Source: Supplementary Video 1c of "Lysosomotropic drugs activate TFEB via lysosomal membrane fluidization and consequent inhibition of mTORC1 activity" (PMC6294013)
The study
The authors work with cultured human cancer cells and ask how weakly basic, hydrophobic drugs that accumulate in lysosomes affect the lysosome and the signalling linked to it, including the transcription factor TFEB.

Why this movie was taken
It is one of a set of five calcium recordings (no drug, siramesine, chloroquine, and recordings of cells pre-treated with the calcium chelator BAPTA-AM). This one shows U2OS human osteosarcoma cells with chloroquine (100 µM), without chelator. Cells were pre-loaded for 30 min with Fluo-8-AM (3 µg/ml), a cell-permeable calcium dye that is brighter when calcium is higher, then washed. Single grayscale panel, live fluorescence on an InCell Analyzer microscope. The printed clock runs from 00:00 to 15:00, read as min:s. The legend says one image every 30 s, but 46 frames over 15 min fits about 20 s. The exact moment of drug addition relative to the first frame is not stated. No scale bar is given.

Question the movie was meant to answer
Does Fluo-8 fluorescence in the cells change during 15 min with chloroquine, and if so, when, in which cells and in what pattern?

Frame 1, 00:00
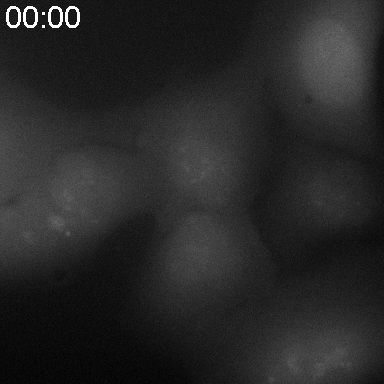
These U2OS cells are probably resting with low cytosolic calcium: Fluo-8 is dim and diffuse in every cell, with no cell flaring and no wave front, although dimness alone cannot give the calcium level. In mammalian cells generally, pumps in the plasma membrane and endoplasmic reticulum hold cytosolic calcium near 100 nM, while the ER and the acidic lysosomes store it at far higher levels. Lysosomes can release calcium through channels such as TRPML1, and the local rise can activate calcineurin, which dephosphorylates TFEB and lets it enter the nucleus [PMC4931332]. Chloroquine crosses membranes uncharged, then becomes protonated and trapped inside lysosomes, raising their pH and swelling them. The experiment asks whether that stress moves calcium into the cytosol.

Fluo-8 is brightest over the rounded central region of each cell, probably the nucleus and the thick cytoplasm around it, and fades into the thin margins. The cell at the upper right is brightest, but a single-wavelength dye cannot separate higher calcium from more dye or a thicker cell. A few small bright spots beside the nuclear region of the left-hand cell, and in the cell at the lower edge, may be dye caught in vesicles, possibly lysosomes. The upper-right cell already has a small dark spot beside its nucleus, probably a vesicle that excludes dye. Because the time of drug addition is unknown, this frame may not be a true pre-drug baseline.

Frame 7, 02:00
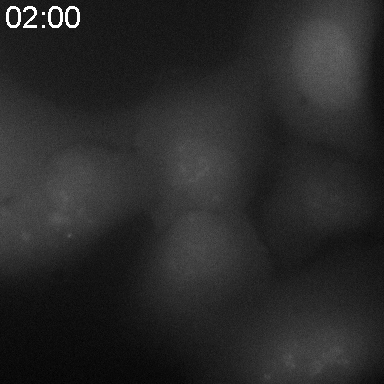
The cells show no cell-wide calcium rise in these two minutes: diffuse Fluo-8 stays within about 5% of its starting level in most cells, none flares, and the brightest cell, at the upper right, remains brightest. Its nucleus dims by about 4% while its cytoplasm gains about 5%; opposite changes of that size fit a small focus or shape change better than calcium, which would normally move both together. If chloroquine is already present, its early entry into lysosomes has not caused a detectable rise in calcium across a whole cell.

That does not rule out lysosomal release. Lysosomes occupy only a small share of cell volume, so a modest leak would probably be diluted, bound by cytosolic buffers and pumped away before it registered in this diffuse signal. Sampling every 20 s could also miss brief local events. The spots beside the nuclear region of the left-hand cell persist but have begun to fade, the largest most clearly; those in the lower-edge cell fade less. Spots that last for minutes fit dye held in vesicles better than brief calcium puffs.

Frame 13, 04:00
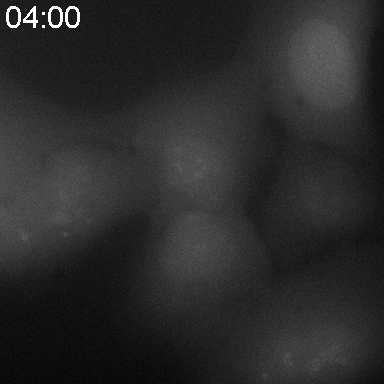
The cells still show no calcium transient: through four minutes on the clock no cell flares and no wave crosses a cell or passes to a neighbour. The upper-right cell's cytoplasm reads about 12% above its start while its nucleus reads about 5% below. Nuclear and cytosolic calcium normally equilibrate quickly [PMC8467696], so this opposed change is more likely a focus or shape change than a calcium rise; dim regions between the cells brighten over the same minutes. If chloroquine is already present, any calcium leaving the lysosomes is still too little, too local or too quickly cleared to register clearly.

The upper-right cell now shows a smoother oval, which supports reading this region as the nucleus.

The left-hand cell is slowly losing signal, by about 6%, and its vesicle-like spots have lost nearly a third of their contrast; the lower-edge cell's spots fade less. They neither enlarge clearly nor spread signal into the surrounding cytoplasm, so lysosomal swelling or rupture is not evident. Bleaching, dye loss, focus or falling vesicular calcium could each dim them.

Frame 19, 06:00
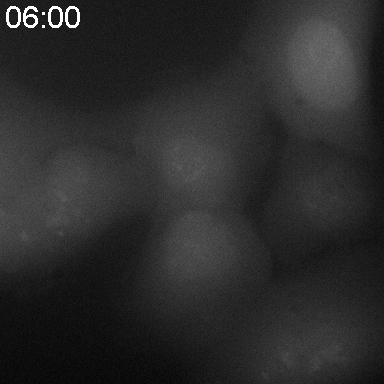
The upper-right cell is probably beginning to raise its cytosolic calcium slightly. From four to six minutes its nucleus and cytoplasm brighten together, the nucleus from about 5% below its starting level to 4% above, the cytoplasm from about 12% to 28% above, with a small step at 06:00. Because both compartments now rise in the same direction, focus explains this less well than it explained the earlier opposed changes. The rise is small, and cells without drug can drift by a similar amount, so it is not yet evidence of a chloroquine response. The central cell, the cell beneath it and the dim right-hand neighbour stay within about 5% of their start.

The left-hand cell has lost about 10% of its signal and the lower-edge cell 10 to 20%, and their vesicle-like spots are fainter than at four minutes. Uniform bleaching alone does not explain this, because the central cells do not dim. Loss of calcium or dye from these cells and their vesicles is possible, but their cytoplasm does not brighten as it would if vesicles emptied calcium into it; a local focus change could contribute.

The dark spot beside the upper-right nucleus does not enlarge, so it is not evidence of chloroquine-induced swelling.

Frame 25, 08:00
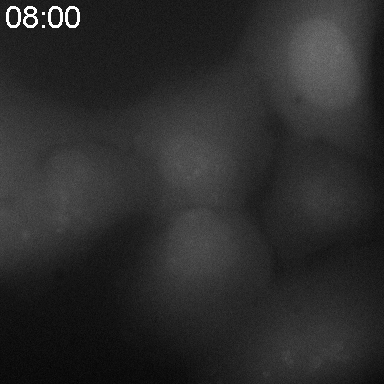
The upper-right cell holds the small gain it made around six minutes without adding much: its nucleus stays about 6% and its cytoplasm about 30% above their first readings, with no spike. Influx or release and clearance are probably close to balance again, at a slightly higher calcium level if the earlier gain was calcium. No other cell flares or passes a wave to a neighbour; the central cell and the one beneath it stay near their starting level.

The left-hand cell continues to lose signal, now about 14% down, and the lower-edge cell 14 to 23%. Their vesicle-like spots fade but keep their pattern and fineness, so they are dimming more than blurring. Bleaching of stored dye, dye loss or a fall in vesicular calcium could do this; Fluo-8 alone cannot separate them.

The dark spot beside the upper-right nucleus persists at the same width. A swelling, dye-excluding vacuole would look like this, and chloroquine is known to produce such vacuoles, but similar dark spots lie beside nuclei of cells recorded without drug, so this one needs no drug effect.

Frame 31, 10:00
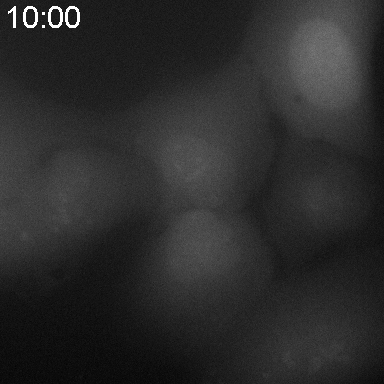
The cell beneath the central one raises its calcium briefly: at 08:20 Fluo-8 increases by about 10% across its nucleus and by a similar amount in the cytoplasm beside it, stays up until about 09:20 and falls back by 09:40. The increase follows that cell's outline while most of its neighbours do not change with it, so it is probably a small calcium transient rather than lamp flicker. Release followed by pumping back would give this shape over about a minute. Fluctuations of similar size also occur without drug, so it need not be caused by chloroquine.

The upper-right cell keeps its raised level and gains a little more by ten minutes, its nucleus about 11% and its cytoplasm about 34% above their start. The left-hand and lower-edge cells continue to lose signal.

The central cell's small spots over the nuclear region shift in pattern and sharpness from one sample to the next, at times forming short streaks. They are probably dye-holding vesicles lying above or below the nucleus and moving or drifting through focus. Sampling every 20 s cannot follow individual vesicles, and none visibly brightens the cytoplasm around it, so there is no evidence of local release.

The dark spot beside the upper-right nucleus persists without widening.

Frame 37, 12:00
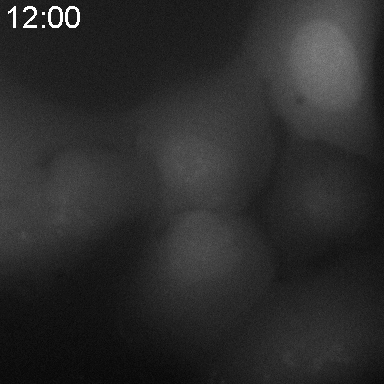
The upper-right cell is probably raising its calcium further. After a small dip at 10:40, partly shared with the rest of the field, its nucleus climbs to about 22% and its cytoplasm to about 45% above their first readings by 12:00, with a clear upward step at 11:20. The two compartments rise in step, and the nuclear edge shows no lasting gain in relative sharpness, so a focus shift is an unlikely main cause. The slow climb fits influx or release slightly outpacing clearance; its source is not visible.

The central cell, the one beneath it and the dim right-hand cell end the interval near their earlier levels, and no wave crosses between neighbours. The left-hand cell has fallen to about four fifths of its starting signal and the lower-edge cell to about two thirds, their vesicle-like spots fading in place rather than blurring. These cells therefore give no sign of rising calcium; loss of dye or vesicular calcium, or bleaching, are possible reasons.

The dark spot stands out more mainly because the cytoplasm around it is brighter: its relative darkness and width hardly change, which fits a stable dye-excluding vesicle better than a chloroquine-swollen vacuole.

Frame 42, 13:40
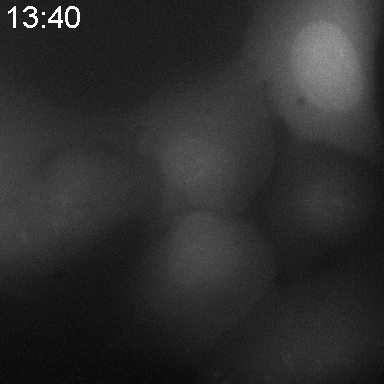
The upper-right cell raises its cytosolic calcium faster: after a pause at 13:00, Fluo-8 in its nucleus reaches about one and a half times its starting level by 13:40, and its cytoplasm about 1.7 times. The nucleus gains more signal in absolute terms, but the two rise by similar proportions over this interval, as expected if calcium enters the cytosol and equilibrates through nuclear pores. Thickening of the cell could contribute, but its outline barely changes. The climb over tens of seconds suggests that influx or release is outpacing the pumps. Lysosomes, the ER or the plasma membrane could each be the source: other weak bases have been shown to release ER calcium by raising cytosolic pH [PMC6382017], and a stressed or leaky cell could do the same without chloroquine.

Two other cells respond briefly. At 13:00 the central cell and the dim right-hand neighbour brighten together by about 10% along their own outlines, then return to near baseline by 13:40. These are probably small calcium transients. Sampling every 20 s cannot show whether one triggered the other, and cells without drug fluctuate by similar amounts.

The left-hand cell keeps dimming, to about three quarters of its start, and the lower-edge cell dims more, so the sustained rise is not a population response.

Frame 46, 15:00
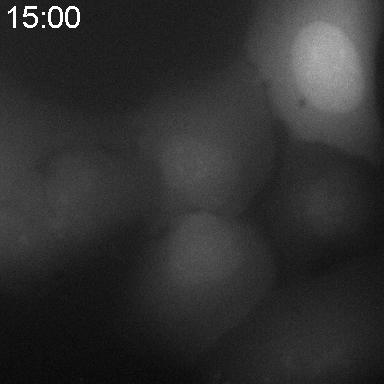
The upper-right cell keeps raising its cytosolic calcium: by 15:00 Fluo-8 reaches about 1.8 times its starting level in the nucleus and twice in the cytoplasm, their highest values, with no fall back. The nuclear signal has lately been gaining about a quarter of its starting value per minute, more than twice its pace between 11:00 and 13:00. The nucleus and cell outline barely change in size or sharpness, so this is probably calcium rather than focus. A sustained, quickening climb fits a leak or influx that outpaces the pumps. Its source remains open: lysosomes, the ER or the plasma membrane, perhaps in a cell already failing.

The cell beneath the central one brightens by nearly 10% in the last frame, too late to tell whether this is another brief transient. The central cell and the dim neighbour show no sustained rise, while the left-hand cell has lost about a quarter of its signal and the lower-edge cell about 40%. The dark spot beside the bright nucleus does not widen, giving no sign of vacuole swelling.

Over these 15 minutes with chloroquine, then, one cell makes a large sustained rise and others make only brief small ones. The large rise exceeds any in the no-drug recording, but one cell cannot establish that the drug caused it. Small lysosomal releases remain possible below detection.

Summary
U2OS cells keep cytosolic calcium low by pumping it out of the cell or into the ER, while ER and lysosomes store it. Chloroquine becomes trapped in acidic lysosomes, and the resulting stress could release calcium, activate calcineurin and send TFEB to the nucleus. Fluo-8 reports only the calcium step.

For the first four minutes no cell showed a convincing calcium rise. The upper-right cell then gained slightly in nucleus and cytoplasm together, held that level from about 06:20 to 09:20, climbed again from about 11:00 and rose fastest after 13:20, reaching 1.8 times its starting signal in the nucleus and twice in the cytoplasm by 15:00. Influx or release was probably outpacing clearance in that cell. The cell beneath the central one rose by about 10% from 08:20 to 09:20 and again at 15:00; the central cell and the dim right-hand neighbour rose together by about 10% at 13:00. The left-hand and lower-edge cells dimmed steadily, by about a quarter and 40%, as their vesicle-like spots faded. No cell showed clear vacuole swelling.

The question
Yes, Fluo-8 changes, but only one cell makes a large, sustained rise. The upper-right cell gains a little from about five minutes, pauses, then climbs at a quickening pace from about 11:00 without falling back. Three other cells show only brief, small, cell-wide increases, and two lose signal. No travelling wave is resolved.

The movie answers when, where and in what pattern for this small field, but only partly answers whether chloroquine raises calcium. In the no-drug recording, measured cells end between 13% below and 6% above their start, so a doubling is unusual; with siramesine one cell also doubles, late. Yet small fluctuations occur without drug, the time of drug addition is unknown, and one cell cannot represent the population. In the two BAPTA recordings such fluctuations are about half as large once the first minutes have passed, which supports calcium as their basis without identifying its source.

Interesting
First, the strongly responding cell was already brightest at 00:00. It may have started with higher calcium and weaker clearance, or simply held more dye. Brightness at the start is certain; its link to the response is a guess from one cell. A ratiometric calcium sensor across many cells, with a death dye, would test it and show whether this cell was failing.

Second, the small transients fill whole cells, and at 13:00 two neighbours rise in the same sample. They could be spontaneous, coupled or drug-induced. I have fair confidence that they are calcium, because they follow cell outlines and comparable fluctuations shrink with BAPTA, but little confidence in a drug effect. Faster imaging before and after a timed drug addition, with a gap-junction blocker, would decide.

Third, vesicle-like spots in the left-hand and lower-edge cells lost about half their contrast while keeping their pattern. This is fading more than blurring, so focus drift is not a sufficient explanation, and uniform bleaching fits poorly because the central cells did not dim. Loss of vesicular calcium or dye is possible, but the cytoplasm there did not brighten. A LAMP1 marker, a lysosomal calcium sensor and a pH control would separate these explanations.

